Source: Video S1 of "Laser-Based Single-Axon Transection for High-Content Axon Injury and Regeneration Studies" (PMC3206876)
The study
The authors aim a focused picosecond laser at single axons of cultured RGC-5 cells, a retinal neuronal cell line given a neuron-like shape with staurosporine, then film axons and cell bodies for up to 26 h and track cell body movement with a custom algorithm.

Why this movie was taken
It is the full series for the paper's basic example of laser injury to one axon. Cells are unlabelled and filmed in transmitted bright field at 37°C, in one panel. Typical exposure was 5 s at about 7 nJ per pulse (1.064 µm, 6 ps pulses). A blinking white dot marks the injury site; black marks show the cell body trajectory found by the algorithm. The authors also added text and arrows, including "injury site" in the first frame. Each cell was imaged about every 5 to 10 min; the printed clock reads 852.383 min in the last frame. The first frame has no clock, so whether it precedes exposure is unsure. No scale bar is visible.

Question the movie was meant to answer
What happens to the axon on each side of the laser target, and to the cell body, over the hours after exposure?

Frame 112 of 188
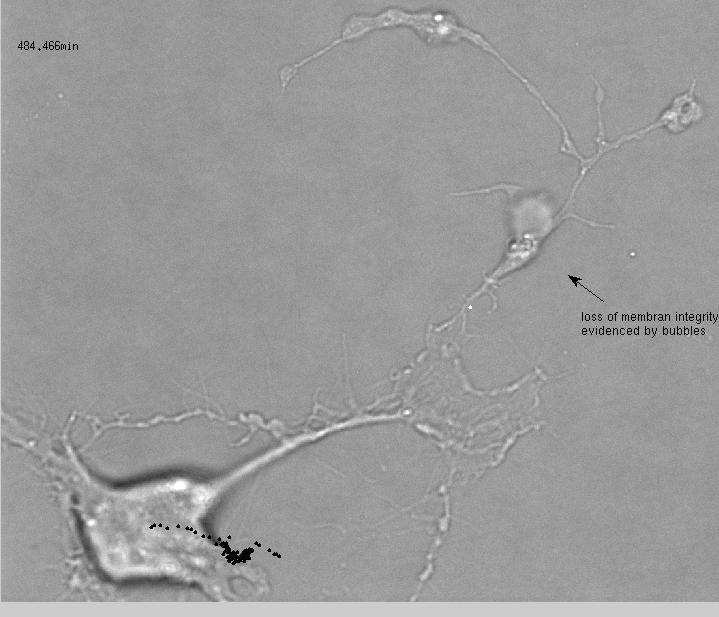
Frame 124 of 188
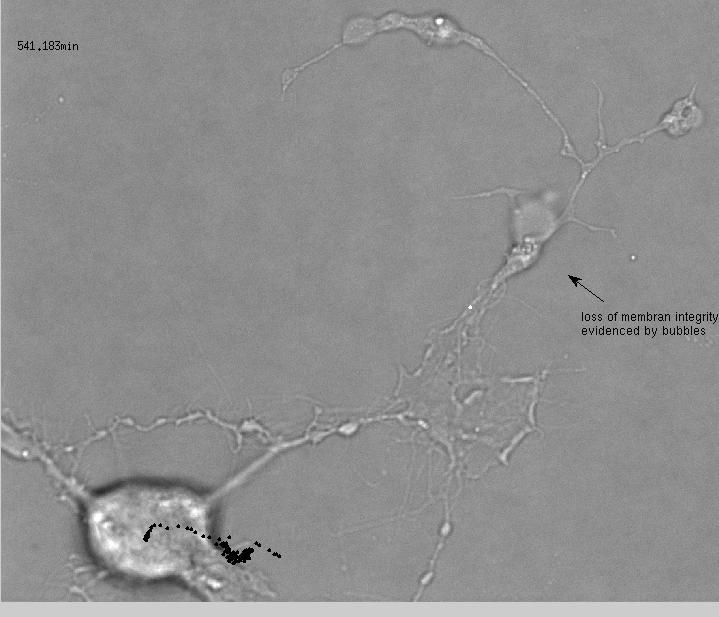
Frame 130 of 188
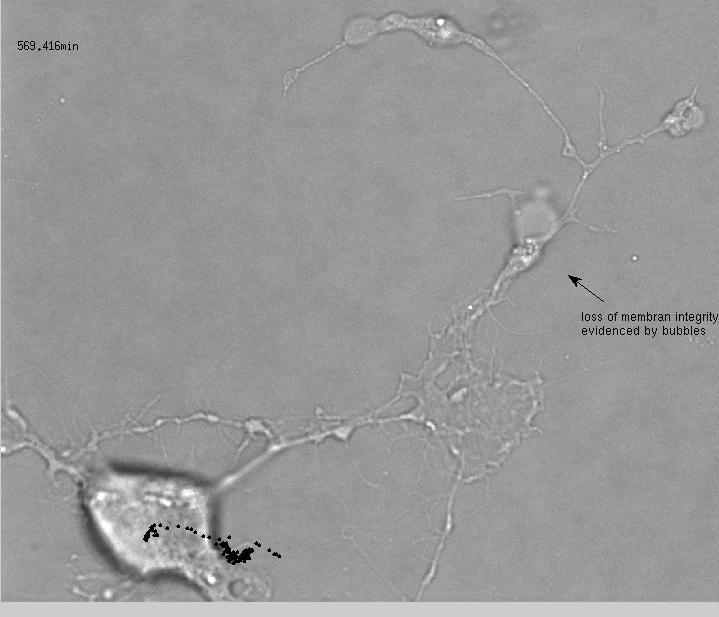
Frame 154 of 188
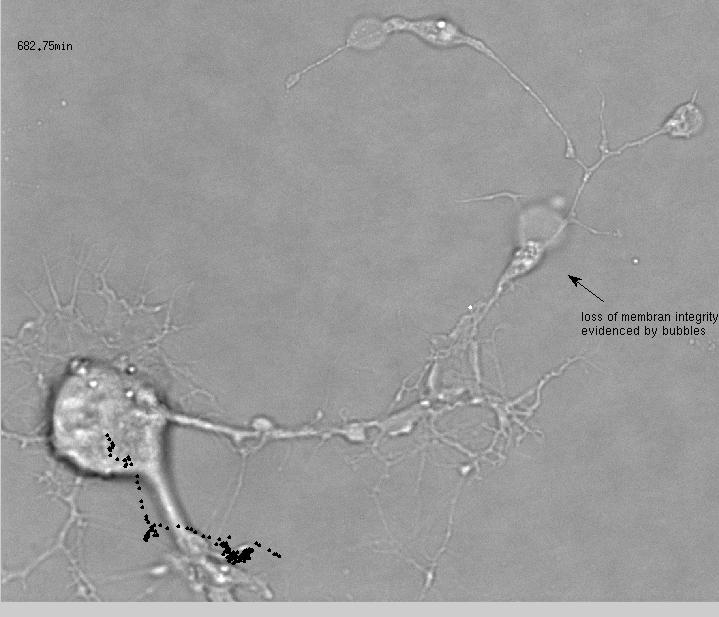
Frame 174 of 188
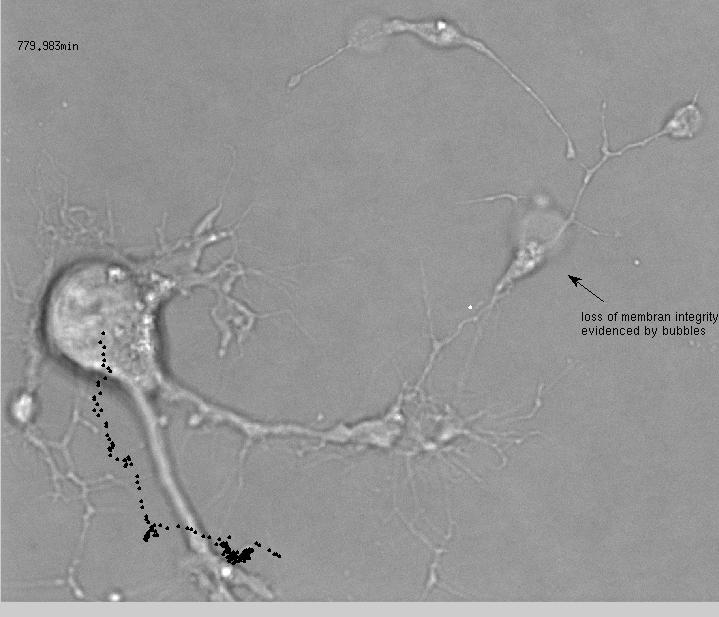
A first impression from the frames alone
Vesicle clustering precedes a new protrusion on the same side, twice. Seen: a row of bright vesicles gathers on the side facing the bridge by about 565 min, before the fan visible at 588 min. From about 697 to 740 min vesicles line up on the side facing the injury, and a thick forked protrusion is present there by 765 min. Inference: vesicle polarisation may predict or supply the next front, perhaps by centrosome or microtubule reorientation. Sparse sampling and crowding by body shape are alternatives, and two episodes are few.

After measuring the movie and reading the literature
Bright granules near new protrusions do not predict them
In one migrating nerve-like cell, bright granules came into view 10-20 min before one new fan opened on the same face, but the claimed second episode was the same cluster beside an outgrowth already there, and three other cells did not show granules gathering on the side that then advanced.

The decisive tests, labelling the granules and measuring lag over many turns, cannot be run on this material. What can be counted goes against the prediction: 1 of 2 claimed episodes has the stated order, and 0 of 3 other measured cells repeat it.

The large cell in Video S1 rounds up, flattens again and migrates upward. In the first episode a diffuse bright band is present at the upper right from about 532 min and becomes a row of granules at 555-569 min. The fan is not first seen at 588 min: the upper-left halo fails at 569 min, the next sector at 579 min, and filaments show at 574-583 min. The row therefore leads by some 10-20 min, and the fan opens first at the other corner of that face. Spot contrast climbs as the halo disappears, so flattening probably makes granules easier to see; background sharpness stays steady.

The right-hand column at 707-731 min is real but is not a second gathering. About half or more of the detected spots lie in the right/upper-right sector through frames 134-171. Their mean angle does turn from about 75 to 30 degrees, so the cluster reorganises before the fork is distinct; that is the part that favours the first reader. But filaments fill the sector from about frame 148, and the fork is the right flank of the old fan thinning into an arm.

In Video S4 the soma moves behind a wide fan with its granules at the rear, below a smooth, probably nuclear, region. Stricter counting gives 158 front and 320 rear spots, rear in excess in 13 of 13 frames, near even in one; a looser count gave no bias (928/873), with a faulty mask. Later a broad process grows from the granule-poor front. Video S3 leans the same way, 32/53. Video S2 is near even, 331/286, although granules enter its lower-right fan by eye. Frames share granules, so these are descriptions of three cells, not statistics. Video S5 was not measured.

Inferred: granules fill the non-nuclear part of the soma, which faces the protrusion in some cells and away in others. Untested: cause, granule identity, nucleus, centrosome. The paper's text, read in full, and Figures 1-3, 6, 7 and File S1 do not address this. The nearest opened paper shows that displaced Rab25 endosomes can drive protrusion; the mechanism is possible elsewhere, but this movie does not show it.

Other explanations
1. Vesicle polarity predicts or supplies the protrusion (about 10%). For: S1 episode 1 (1 event); granules near the S2 lower-right fan by eye; driven Rab25 endosomes can cause protrusion (PMC12227070). Against: fan opens at the other corner of the face, episode 2 is not an independent event, S4 and S3 lean the other way, S2 is near even.
2. Optical appearance alone, from loss of the dark halo (about 10%). For: contrast rises with flattening. Against: granules visibly rearrange between frames with steady background sharpness.
3. Passive crowding where the soma is stretched between processes (about 5% as the sole cause). For: the right column lies beside a concave edge between two processes. Not separable from the best explanation here.
4. Centrosome or microtubule turning: a mechanism for rival 1; cannot be tested without labels.

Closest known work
Nearest: PMC12227070 (passages opened). Magnetic relocation of Rab25 recycling endosomes is followed by actin protrusion, also at the former rear. Same: vesicle position near a protrusion. Differs: labelled endosomes, causal manipulation, ovarian cancer cells; here unlabelled granules of unknown identity.
PMC10913830 (review, passages opened): centrosome and Golgi cluster near the coming axonal neurite in several neurons; nucleating sites gather on one side before a neuroblastoma neurite. Differs: microtubule organising centres, not granules; it notes a Drosophila case not dependent on centrioles.
PMC4684327 (passages opened): RGC-5 and 661W look alike after staurosporine; the passages retrieved do not mention granules.
PMC6927751 (search abstract only): late endosome/lysosome transport supports axon growth.
Left as new: nothing firm; one loosely ordered event.

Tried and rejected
Whole-soma spot centroid in S1: contaminated by edges and processes. Inscribed-circle soma: failed in frames 126-130, 132 and 133 where the soma touches the image bottom; those values are not used, and column-wise halo and top-band counts replace them. Automatic S4 mask: 928/873, no rear bias, mask took in processes; replaced by hand-placed circles and a stricter threshold, a choice made after seeing the frames. Polarity before about frame 97 was not measured because the soma is cut by the frame edge. Not possible here: labels, motor inhibition, a lag over many turns. Searches 26-28 and 31-33 found no paper on bright-field granule polarity in RGC-5 cells; the search matches titles and abstracts only.

